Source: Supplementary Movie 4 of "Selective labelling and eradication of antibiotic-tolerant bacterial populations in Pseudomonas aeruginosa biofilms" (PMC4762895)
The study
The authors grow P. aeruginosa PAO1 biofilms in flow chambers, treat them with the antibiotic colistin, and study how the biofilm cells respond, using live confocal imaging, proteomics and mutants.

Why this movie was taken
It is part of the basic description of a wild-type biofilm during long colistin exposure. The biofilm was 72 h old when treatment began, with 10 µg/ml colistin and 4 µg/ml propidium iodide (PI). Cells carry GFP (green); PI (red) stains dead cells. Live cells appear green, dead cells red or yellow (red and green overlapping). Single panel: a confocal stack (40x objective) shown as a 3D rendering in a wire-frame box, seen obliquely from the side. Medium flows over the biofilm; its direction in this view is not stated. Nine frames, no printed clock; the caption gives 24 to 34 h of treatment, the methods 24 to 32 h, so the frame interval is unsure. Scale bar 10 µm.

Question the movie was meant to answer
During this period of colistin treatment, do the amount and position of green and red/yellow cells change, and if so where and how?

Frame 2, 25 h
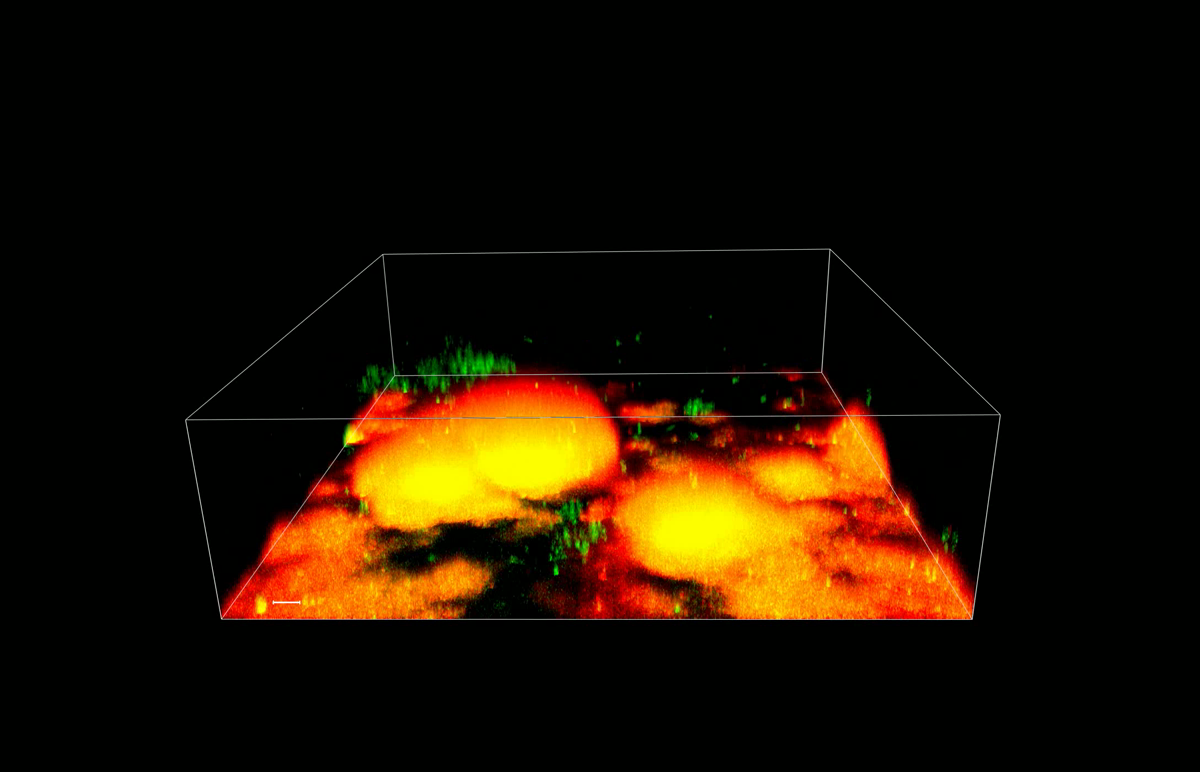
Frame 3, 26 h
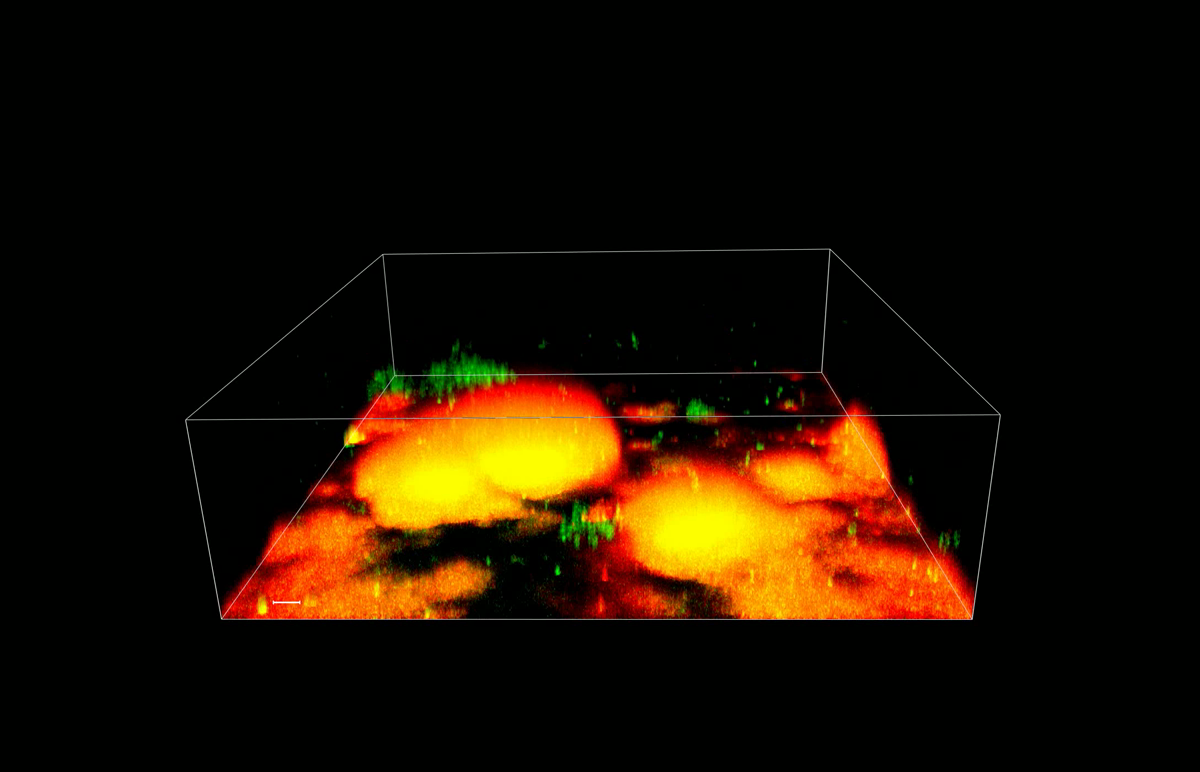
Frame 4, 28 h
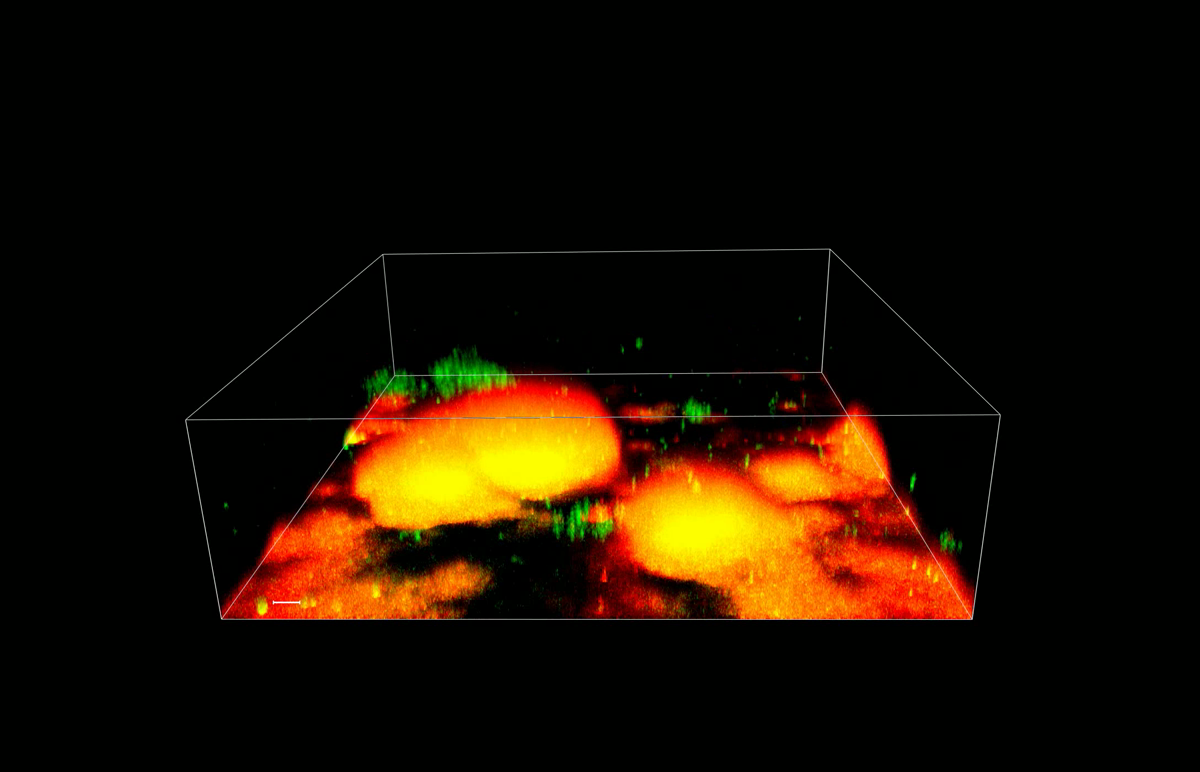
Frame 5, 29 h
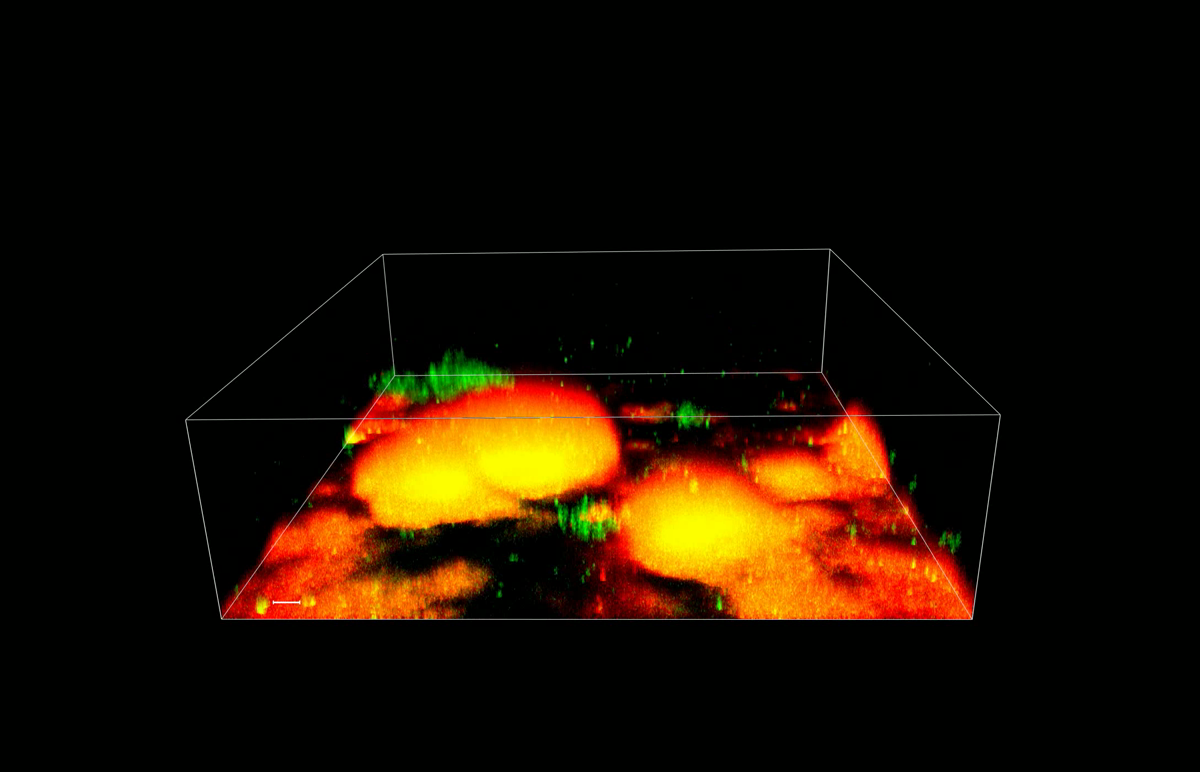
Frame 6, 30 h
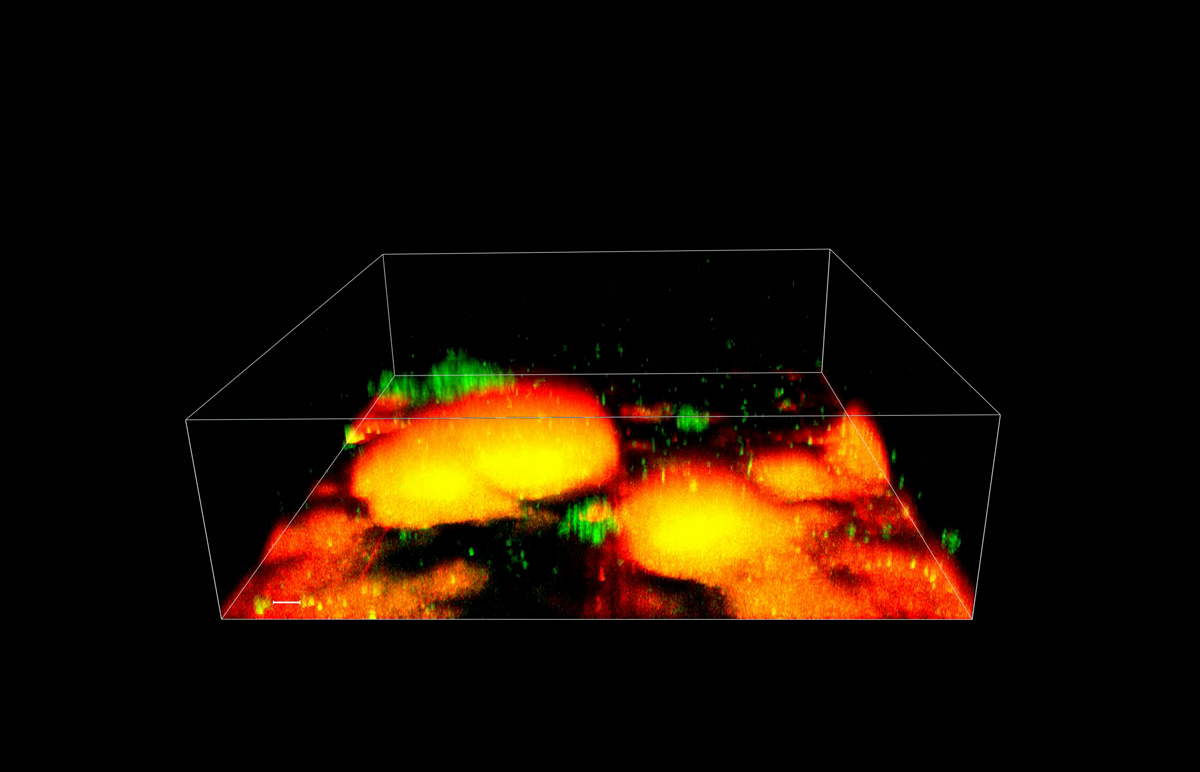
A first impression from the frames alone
A compact survivor aggregate travels as a unit while dead landmarks stay put, and other groups shift in different directions. Seen: the far group keeps its identity while its centre shifts progressively toward the channel and the largest microcolony; the earlier notes put this at roughly 10 µm in both views. Meanwhile the channel group draws toward the second microcolony, roughly the opposite way in this view. Inference: shifts in different directions argue against one uniform push by flow. Collective pili-driven movement, growth on one side with loss on the other, local eddies, or slumping of a soft unlabelled support are all possible. Part of the apparent movement in the oblique view could be a loss of height.

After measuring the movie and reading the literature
A surviving bacterial clump slides between dead clusters
In one biofilm largely killed by colistin, one small clump of surviving bacteria shifted about 9 µm and kept its pattern during its two largest steps, while two of four other survivor groups shifted across or against the flow; what drove the clump is untested.

The tests that would settle the cause could not be run here: raw stacks, marked cells, flow reversal, pilA movies and a second biofilm. What follows is one aggregate in one biofilm, seen from two angles.

After a day in colistin this biofilm is mostly dead, with a few groups of live green cells among dead microcolonies. The first reader noted that one far group seems to travel as a unit while others shift differently. The shift is real. In the top view (Movie 3) dead landmarks stay within about a pixel once a 2 px jitter is removed. The far group's centre moves about 9 µm, leftward and down the image, and its rear retreats as its front advances. Most of the movement falls between frames 4 and 6. Over those two of six intervals the group's internal pattern is found again about 4 µm away, with correlations of 0.87 and 0.79, against 0.33 and 0.09 without a shift and at most 0.71 for flipped or foreign patterns. A third interval is not decisive and three show too little movement to test. Live signal also rises about five-fold, so growth or recruitment contributes. Nearly half of the descent seen obliquely is apparent height loss.

Of five groups measured, two head across or against the stated flow and three, including the far group, head within 36° of it. So uniform push by flow does not explain all groups, but it is not excluded for this one. The channel group, which does head roughly opposite to the far group, mainly draws in its tail. A group anchored on the second microcolony stays put, which also shows that not every survivor group migrates.

The far group ends at a small dead cluster whose red signal fell from 122 to 14.5. Dissolving support could release the clump, or the dead patch could attract it; one track cannot decide. Active cohesive movement is my choice (0.5), passive sliding next (0.3).

The source paper already reports aggregates moving to large dead microcolonies regardless of flow, tracks the back, lower and channel groups, and shows no migration in pilA. The far group is untracked. Small P. aeruginosa microcolonies merging and splitting by pili is older knowledge, cited in PMC8481357. The earlier movies give no repeat. This is a small, unreplicated case of a published behaviour.

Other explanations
1. Passive slide downstream or downward as the dead support dissolves. About 0.3. For: the adjacent dead cluster's red falls from 122 to 14.5; about 6 px apparent height loss and a partly downstream heading; stepwise movement. Against: a cross-stream part; 2 of 5 groups do not follow the flow; the group on the second microcolony stays put. But that group is anchored to a firm microcolony, so it is a weak control.
2. Growth on one side with loss on the other. About 0.15. For: 5-fold rise in live signal; only 2 of 6 intervals clearly show a displaced pattern. Against: in those two the unshifted match is 0.33 and 0.09.
3. Drift, rendering or projection artefact. About 0.05. Against: landmark registration; the two views agree in x within 4 px. That agreement rules out rendering only, since it is one stack.
Uniform flow push on all groups: argued against by 2 of 5 groups, both scattered at the start and neither a clean rigid translation. Not excluded for the far, back and back-left groups.

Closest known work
Nearest: PMC4762895 (opened, source paper): same stack; aggregates migrate to dead microcolonies regardless of flow, pilA needed. Left as new: only that the untracked far group shifted, keeping its pattern in two steps, onto a small fading dead cluster.
PMC8481357 (opened by passages): Flavobacterium microcolonies crawl and merge as units by gliding; it states, citing O'Toole and Kolter 1998, that small P. aeruginosa microcolonies use type IV pili to merge and split. Differs: no antibiotic, no dead support.
PMC8132470 (opened by passages): model of Neisseria microcolonies moving and coalescing by pili; other organism.
PMC13390480 (opened by passages): colistin and P. aeruginosa biofilm subpopulations; the passages found do not concern aggregate movement.
PMC4348357 and PMC11389416 (abstracts only): kin lysis as a danger signal; pili-mediated attraction to another species.

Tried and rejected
Stage drift and duplicated frames: rejected. Threshold dependence: none. Pure perspective effect: rejected, but nearly half the side-view descent is apparent height loss. Chance template match: rejected for 2 intervals, not decisively for frames 6 to 7 (0.89 against 0.85), and not tested by the three small-shift intervals. Unit travel as a general rule: not supported, since the channel group mainly gathers and the lower group was not pattern-tested. Choosing a target from heading: not possible with one track. Frame 1 as the start: rejected, too few joined cells.

